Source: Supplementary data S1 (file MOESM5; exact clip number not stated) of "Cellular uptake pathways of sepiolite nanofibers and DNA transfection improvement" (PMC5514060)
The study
The authors study how sepiolite, a natural fibrous magnesium silicate clay considered as a carrier for DNA, interacts with cultured mammalian cells. They use fluorescence and confocal microscopy, time-lapse video, flow cytometry and electron microscopy.

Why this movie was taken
It follows sepiolite fibres and living cells over time. The cells are probably V79 Chinese hamster cells, used for most of the imaging, but the movie has no detailed caption and human U2OS cells are also used in the paper. Grey appears to be transmitted light (phase contrast) showing the cells; green is the weak natural fluorescence of sepiolite, with no added dye. The sepiolite dose for this clip is not given. Single panel with black side borders; 150 frames. The printed clock runs from 0 to about 17 h 46 min (last stamp hard to read), so about 7 min per frame if evenly spaced. Scale bar 10 µm.

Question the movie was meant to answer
Where are the sepiolite fibres relative to the cells, and does this change over time?

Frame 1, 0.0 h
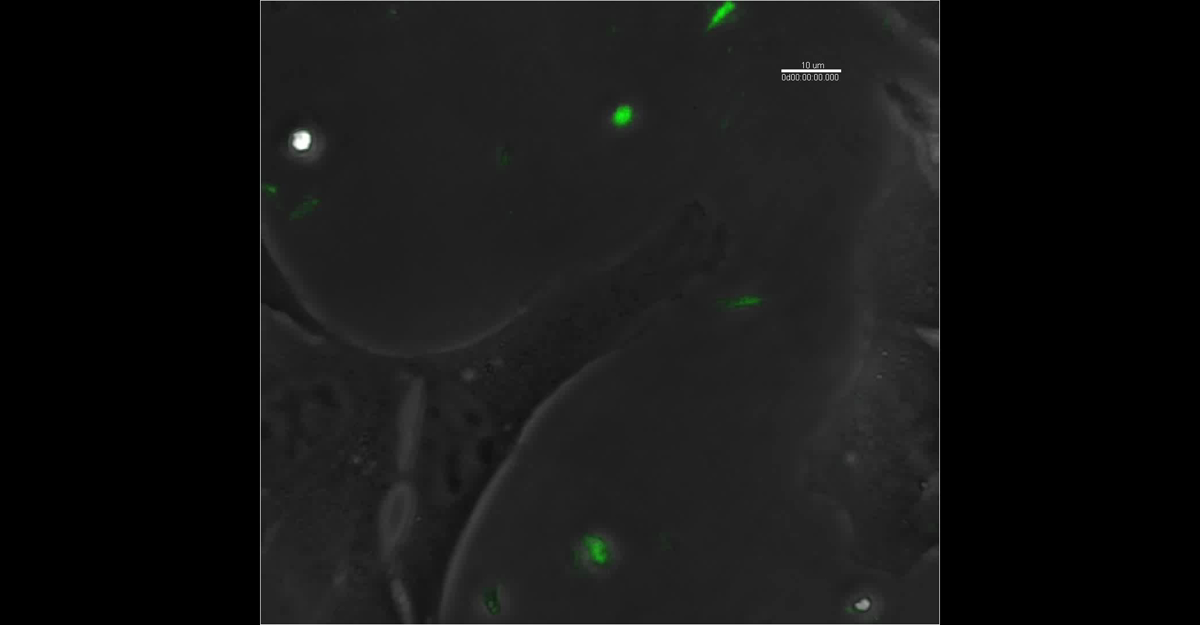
Adherent mammalian cells, probably V79 fibroblasts, share their substrate with sepiolite. In a related preparation most single fibres were only 200-400 nm long and 15 nm wide, small enough for endocytosis or macropinocytosis (PMC5093858); the objects visible here are far larger. Such cells spread by pushing out actin-driven lamellae, anchoring them through adhesions and pulling with myosin, and they can also wrap membrane around particles. The movie tests whether cells meet the clay by crawling to it, and whether they then push it aside, carry it on their surface or take it in.

At the start, cells and mineral are almost entirely apart. Two flattened cells abut along a bright, gapped seam, and one sends a broad arm into open ground; dark spots beside the seam are probably nucleoli. The arm's smooth, inward-curved margins suggest a cortex under tension between anchored points. More cells border the space on the opposite side.

Sepiolite's own fluorescence marks needles and compact clumps several micrometres long, so these must be bundles or aggregates rather than single fibres of that size, and nearly all lie in the cell-free ground. One needle sits just beyond the arm's tip, making it a likely first contact. No clear fibre signal lies within a cell body, although fibres too small or dim to detect could already be there.

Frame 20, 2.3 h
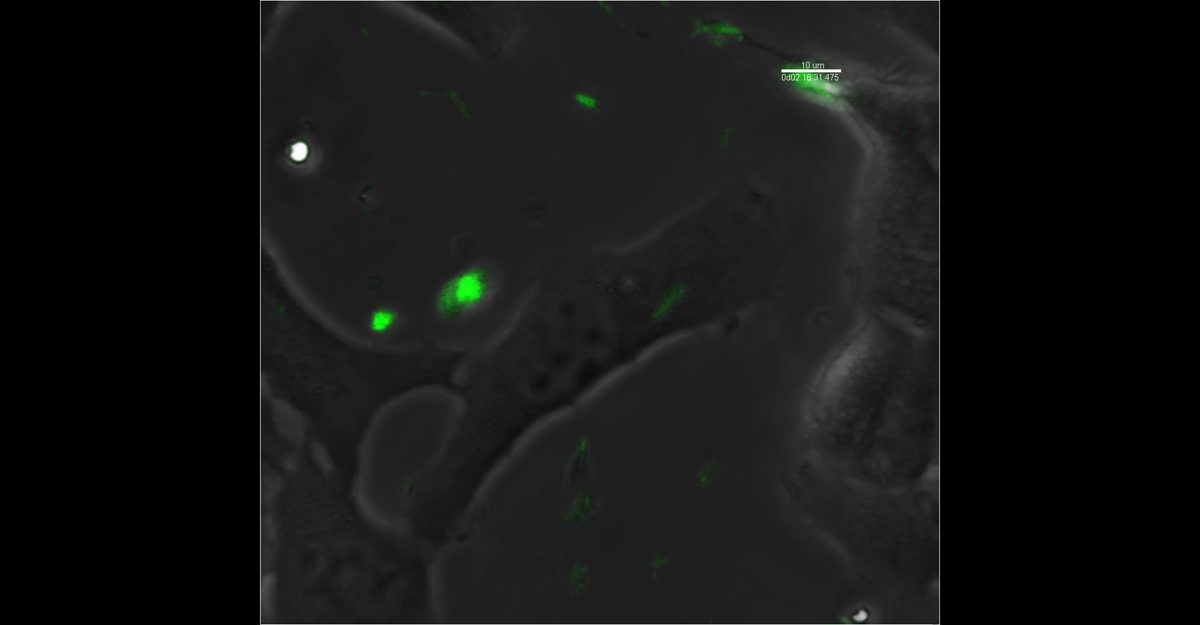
The migrating cell has captured the needle ahead of its arm. Its leading sheet reaches the needle by about 0.7 h; the fibre then swings and moves about 15 µm rearward in 13 minutes, by 0.9 h, against the cell's advance. That is roughly 1.1 µm/min, within the range of retrograde actin flow measured in spreading fibroblasts (PMC2535565), so coupling to that flow through the surface membrane is likely. The fibre then returns several micrometres toward the front and wavers between nucleus and front. Its dimming could be a focus change, so this view cannot separate carriage on the cell from engulfment. The nucleus, marked by its nucleoli, moves over 20 µm into the arm while the seam behind opens into a rounded gap, consistent with traction stretching contacts with the neighbour.

Across the gap, two cells round up by 0.9 h and divide: a deep furrow pinches one into two bright bodies at 1.4 h, and the other leaves two unequal-looking daughters by 1.5 h, which then re-flatten. Rounding to cleavage takes about 40 minutes, a useful reference for normal mitosis in this dish.

A cell nearby extends to a large bundle, which shifts toward it, suggesting tugging. Other clumps appear or vanish abruptly in open ground, more like settling and drifting than cell transport.

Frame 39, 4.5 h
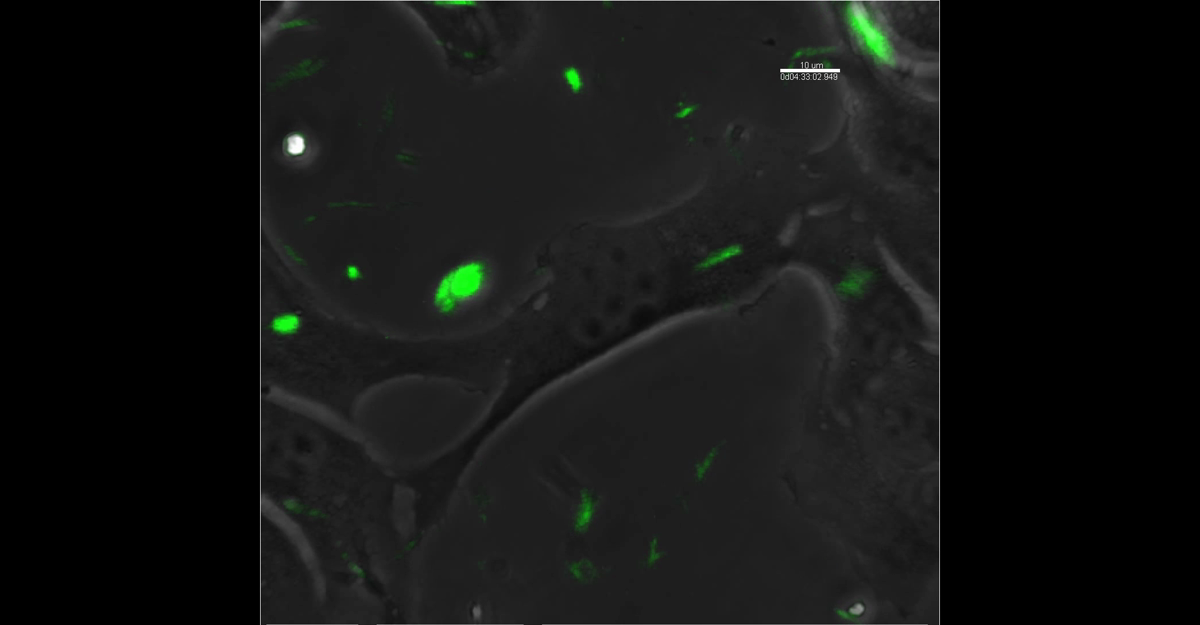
Cells are now collecting clay one by one. The neighbour flanking the seam takes a compact clump from the open ground: its edge meets the clump by 3.0 h, then the clump travels about 15 µm inward by 3.8 h and stalls. That is roughly 0.3-0.5 µm/min, plausible for retrograde actin flow, while lower open-ground fibres barely shift, so drift is unlikely. The large bundle nearby stays outside.

In the migrating cell, the needle fades, then reappears sharp. It has advanced about as far as the nucleus, so it now rides with the cell body. The fading probably reflects height or focus changes; surface attachment and uptake both remain possible.

The arm reaches the opposite cells by about 4.2 h, leaving slits at the contact. The seam gap closes around 3.3 h, then reopens, so it is a fluctuating junction rather than the steady stretching I implied. Dim fibres now also overlie other cells, and a large bundle lies along one cell's margin.

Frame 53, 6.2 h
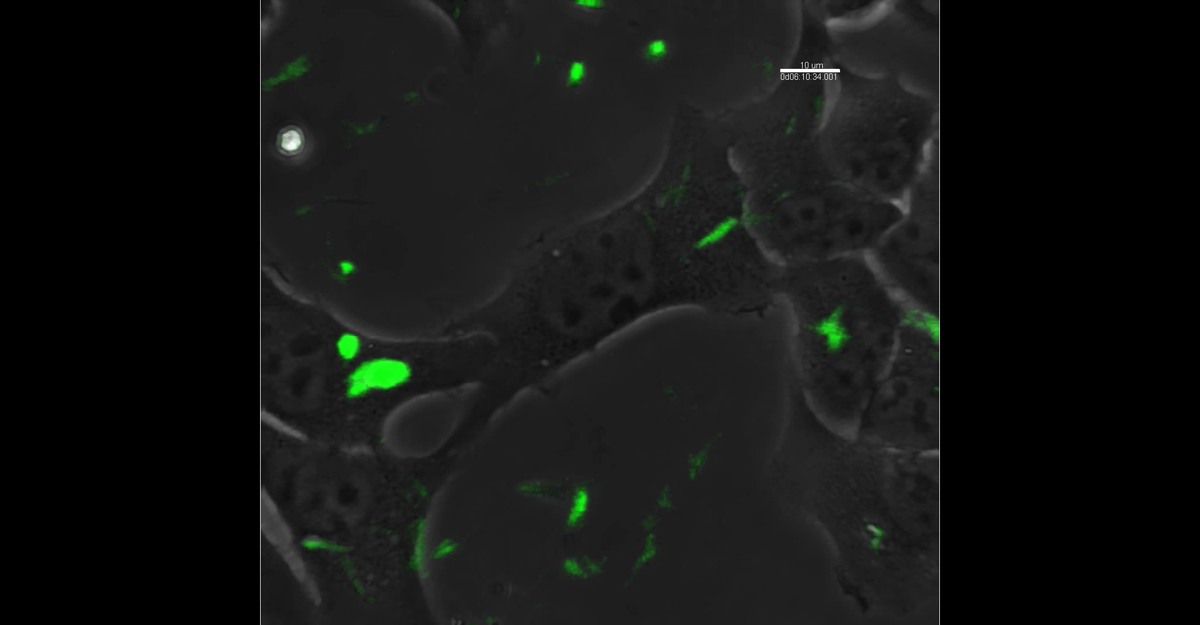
The neighbour has now captured the large bundle and drawn it to its nucleus, in two steps. Between 4.55 and 4.65 h the bundle, until then motionless on open ground, shifts abruptly by about 9 µm onto the neighbour's margin. A pull by a thin process or a toppling of the bundle could explain so sudden a move. After a pause at the edge, it moves about 20 µm inward between 5.1 and 5.8 h, peaking near 0.6-0.7 µm/min, then stops. A smaller clump still in open ground shifts only about 1 µm, so flow in the medium is an unlikely cause.

The clump collected earlier advances about 14 µm by 5.4 h as the nucleus comes into view, then slips back about 5 µm, so the two deposits converge beside it. Actin flow probably carries the cargo until it weakens near the nucleus; dynein hauling of an engulfed particle is possible, but the bundle's roughly 10 µm length makes that harder. Internalisation remains unproven.

The migrating cell's nucleus advances about 12 µm until 5.2 h, then, with its front against the opposite cells, retreats about 10 µm by 6.2 h. The needle goes out and back by about 7 µm, so it follows the cell body. Contact inhibition could explain the retreat. A star-shaped aggregate overlying one of the opposite cells has sharpened and persists.

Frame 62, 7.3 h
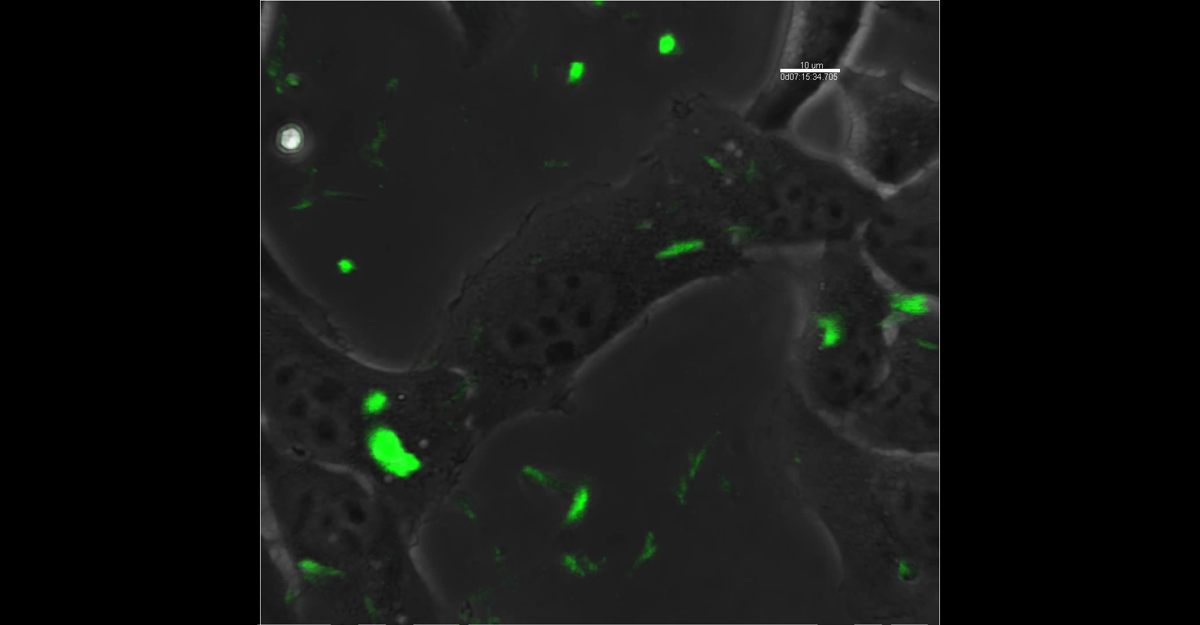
The migrating cell keeps backing away from the opposite cells. Its nucleus moves another 10-12 µm toward the neighbour and the needle follows by about 7 µm, so the fibre still largely rides with the cell body. The front stays in contact while ruffled sheets spread from its flank and rear, which fits contact inhibition redirecting Rac-driven protrusion to free edges. The link to the neighbour first thins as a second notch opens by 6.6 h; then spreading sheets fill both gaps by 6.9 h.

The neighbour's large bundle does not stay parked. It pivots through roughly a right angle, shifts about 13 µm past the nucleus, fastest between 6.4 and 6.6 h, and the smaller clump follows by about 10 µm. The nucleus moves less, so cortical flow or cytoplasmic rearrangement probably turns the cargo as the cell reshapes. Bright fibres in the open ground hardly move, again arguing against drift. Whether the cargo is inside remains unresolved.

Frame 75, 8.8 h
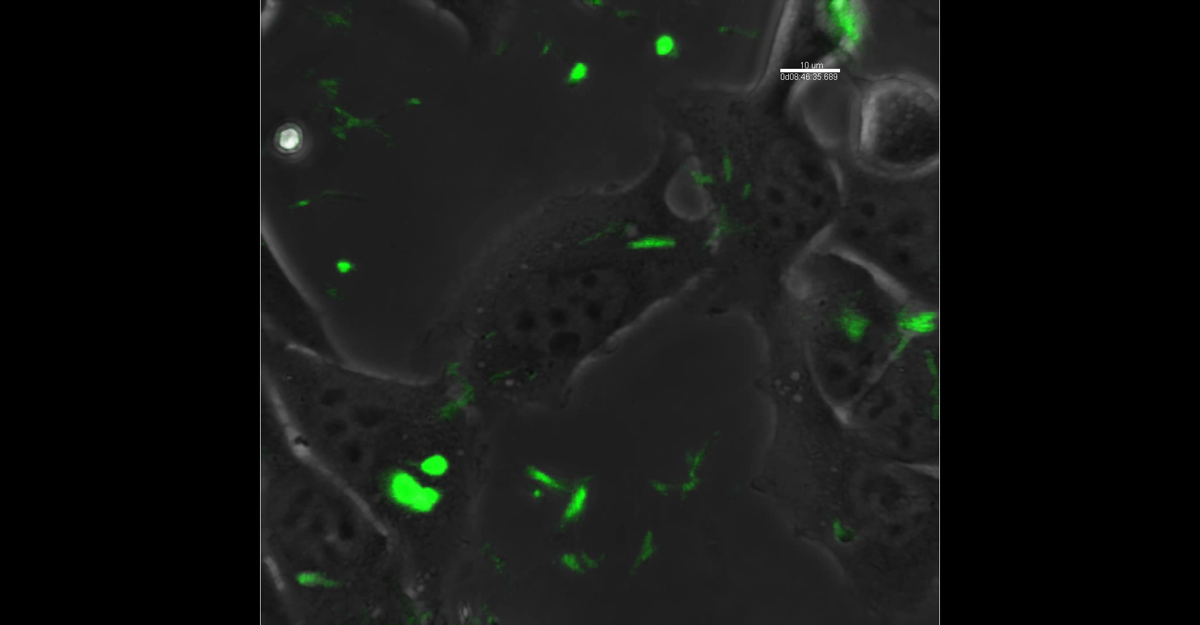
The neighbour is now moving into the open ground, carrying its clay with it. Thin sheets spread from its free flank, probably by Rac-driven actin assembly, while its border with the cell behind sweeps inward. Its nucleus and large bundle shift together by about 7-8 µm. The smaller clump moves nearly twice as far and closes on the bundle, so movement inside or on the cell adds to bulk translocation.

The migrating cell stops reversing: its nucleus edges about 2 µm forward while the needle slips roughly 5 µm rearward, mostly before 8.3 h. This weakens my claim that the needle simply rides with the cell body. Its front contact opens into gaps by 7.8-8.1 h, then largely reseals, leaving one rounded hole, as if traction and protrusion alternate there.

A cell beyond this junction rounds up from about 8.1 h, smooth and without blebs, probably entering mitosis. Dim fibres gather at the neighbour's seam, while fibres on bare ground stay put. Uptake remains unproven.

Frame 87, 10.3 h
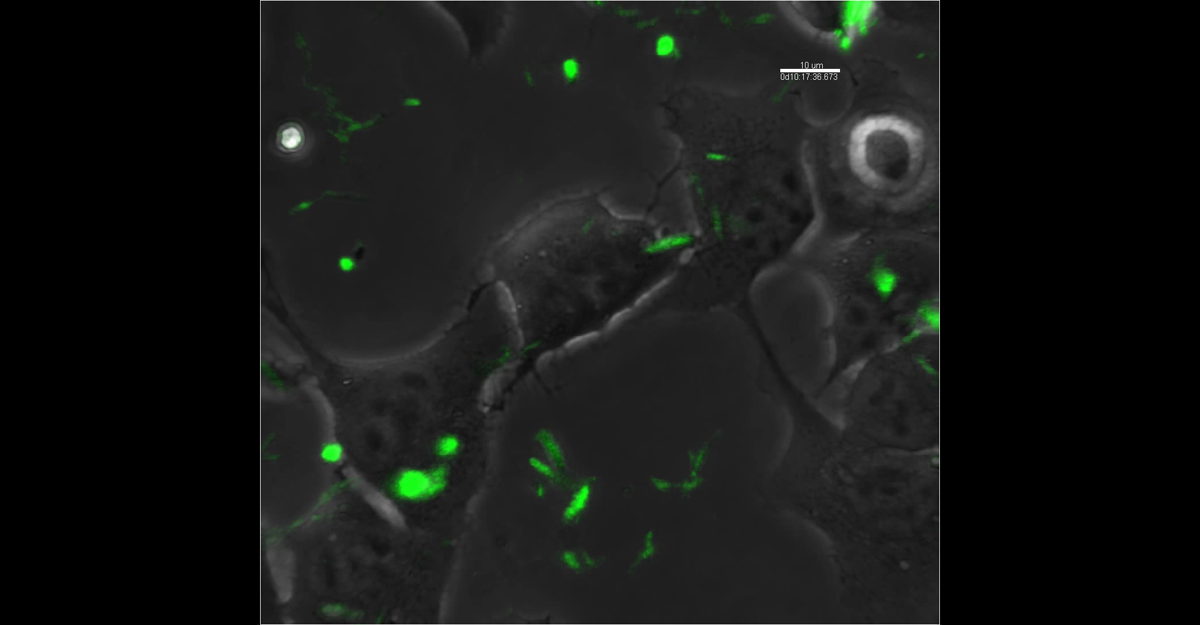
The cell layer is pulling apart at its junctions as the migrating cell contracts. Its broad free-flank sheet withdraws, mainly after 9.5 h. Its outline narrows and brightens in phase as the body thickens, and notches cut into both ends, leaving thin bridges and fine retraction fibres. Actomyosin contraction outpacing adhesion is the likely cause. Early mitotic rounding is possible, since the nucleoli have become indistinct, but thickening could also hide them. The needle shifts only about 3 µm forward, so the shrinking front leaves it almost at the junction.

The opposite cell also separates from its far partners, its trailing connection stretching into a cord beside a growing gap. Behind the neighbour another gap opens, with a bright clump that enters view at 9.5 h and moves about 12 µm to the neighbour's edge, apparently attached to it. The neighbour's own deposits stay by its nucleus.

The rounded cell remains undivided after about two hours, whereas the two cells that divided near the start went from rounding to cleavage in about 40 minutes, so delayed mitosis or detachment must be considered. Uptake is still unproven.

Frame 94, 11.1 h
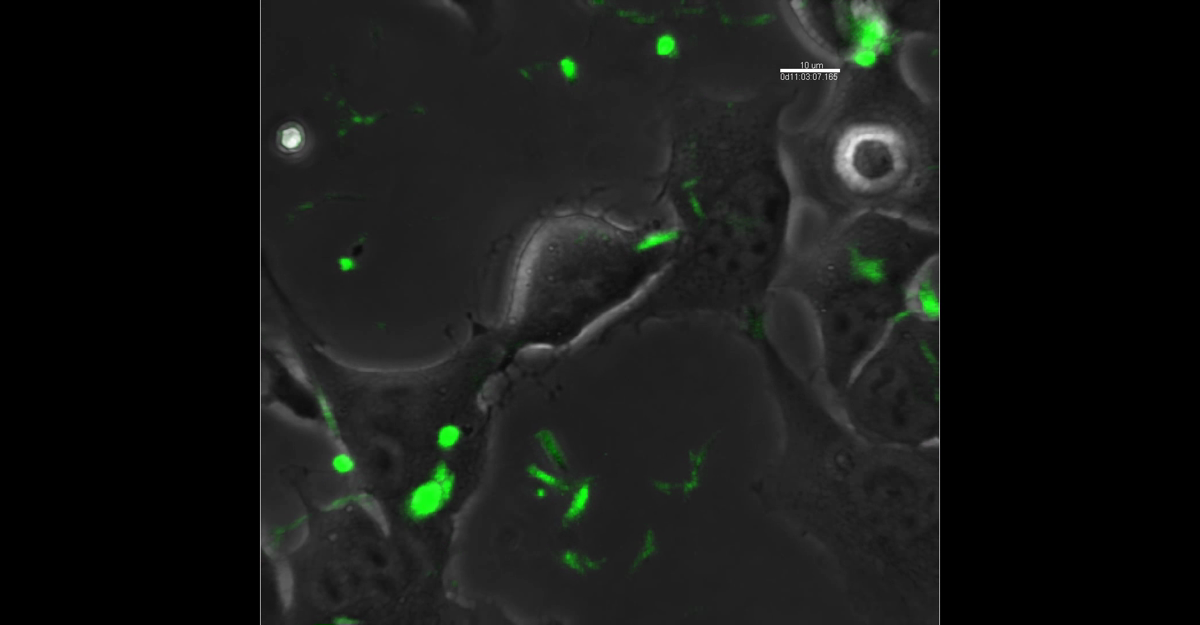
The migrating cell keeps contracting, and its tension now thins the link to the neighbour. Its rear edge pulls in and brightens by about 10.7 h as the body thickens, leaving fine retraction fibres along the flanks and a narrow bridge where the broad seam was. It remains wedge-shaped and anchored at both ends, so the mitotic rounding I considered looks less likely than actomyosin contraction. The needle slips only about 2 µm rearward at the front.

The neighbour has stopped moving into the open ground: its free margin near the bridge retreats, and after 10.9 h its nucleus and large bundle shift back together by roughly 3-4 µm. The smaller clump follows less, widening the space between them, so the deposits are not locked together. The border clump and a long fibre lying along the rear margin travel with that edge, consistent with surface attachment.

Beyond the junction, the gap shrinks as cell margins close in. The rounded cell is still undivided after nearly three hours, favouring arrest or detachment over normal mitosis. Uptake remains unproven.

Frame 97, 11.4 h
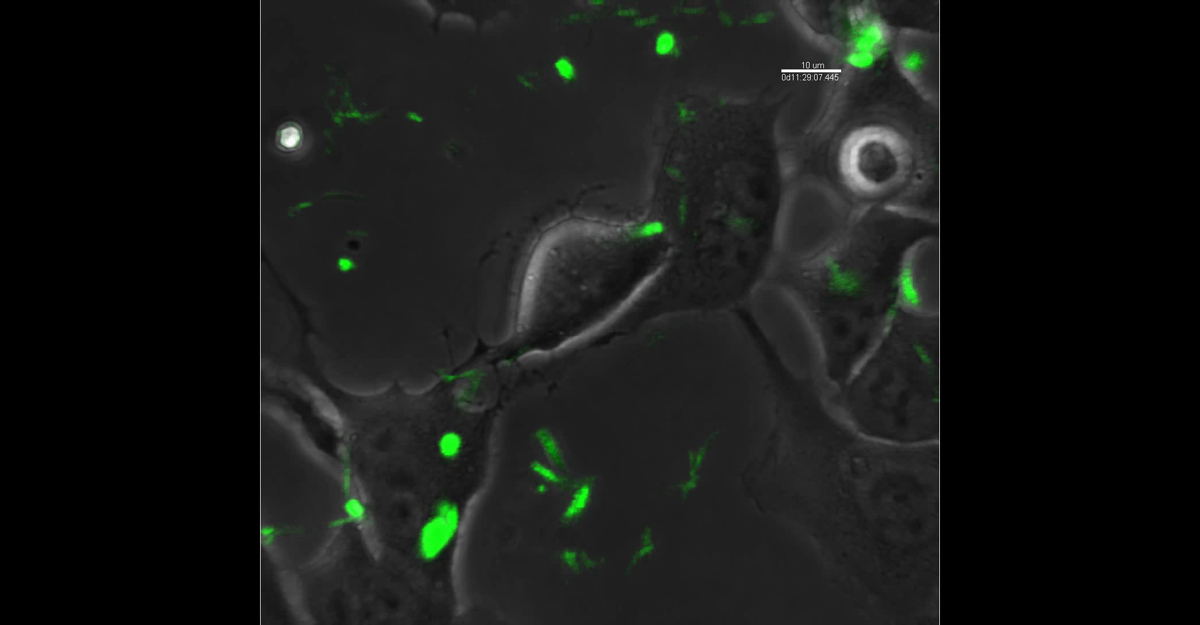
The neighbour is now backing away from the bridge, confirming that its advance has reversed. Its nucleus, marked by nucleoli, moves about 8-9 µm and the large bundle about 6 µm, mostly before 11.3 h, then both nearly stop. The border clump travels roughly 8 µm with the rear margin, whereas the smaller clump shifts only 1-2 µm. The deposits therefore probably couple to different parts of the cortex or cytoplasm. The cell's free margin retreats into cusps, as expected where adhesions pin a contracting edge.

Faint fibres sharpen over a rounded, bleb-like swelling beside the bridge; a focus change could explain their appearance. The migrating cell's rear draws in slightly more, and its needle slips about 2 µm, still at the front.

Beyond it, the opposite cell's outer edge pulls away, so the gap I said was shrinking reopens. The star-shaped aggregate on the next cell shifts about 4 µm toward it. The rounded cell remains undivided; bare-ground fibres mostly stay put. Uptake remains unproven.

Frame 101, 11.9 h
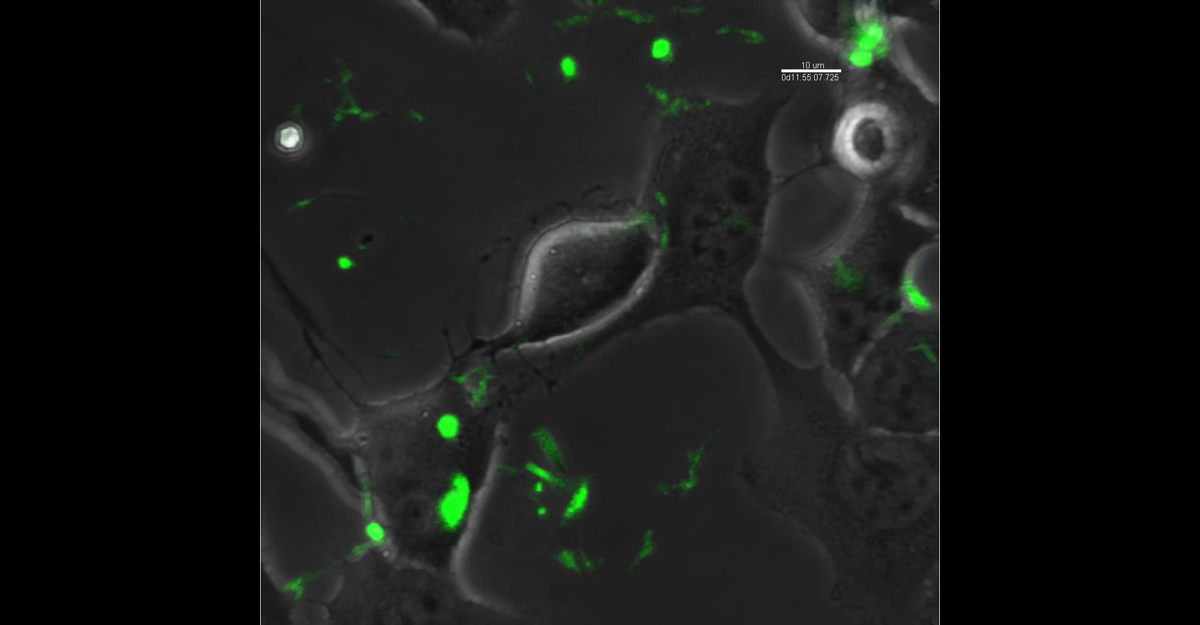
The neighbour is contracting into a compact triangle rather than continuing to back away. Its rear margin pulls in, carrying the border clump about 5 µm, while its trailing corner withdraws along long retraction fibres and its cusped free edge smooths, as if adhesions release under actomyosin tension. The large bundle reverses, advancing steadily about 6 µm toward the bridge; the smaller clump follows by about 3 µm and the nucleus shifts only about 2 µm toward the open-ground side. This again suggests local cortical or cytoplasmic movement of cargo.

The migrating cell's front rounds and brightens after 11.7 h, probably as contact weakens and the body thickens; its needle slips about 2 µm rearward and dims. This lemon shape reopens early mitotic rounding as a possibility, without evidence of chromosomes. A thin sheet widens along its lower flank, from an uncertain cell.

The opposite cell's outer gap enlarges, leaving a tether. The rounded cell remains undivided, and uptake unproven.

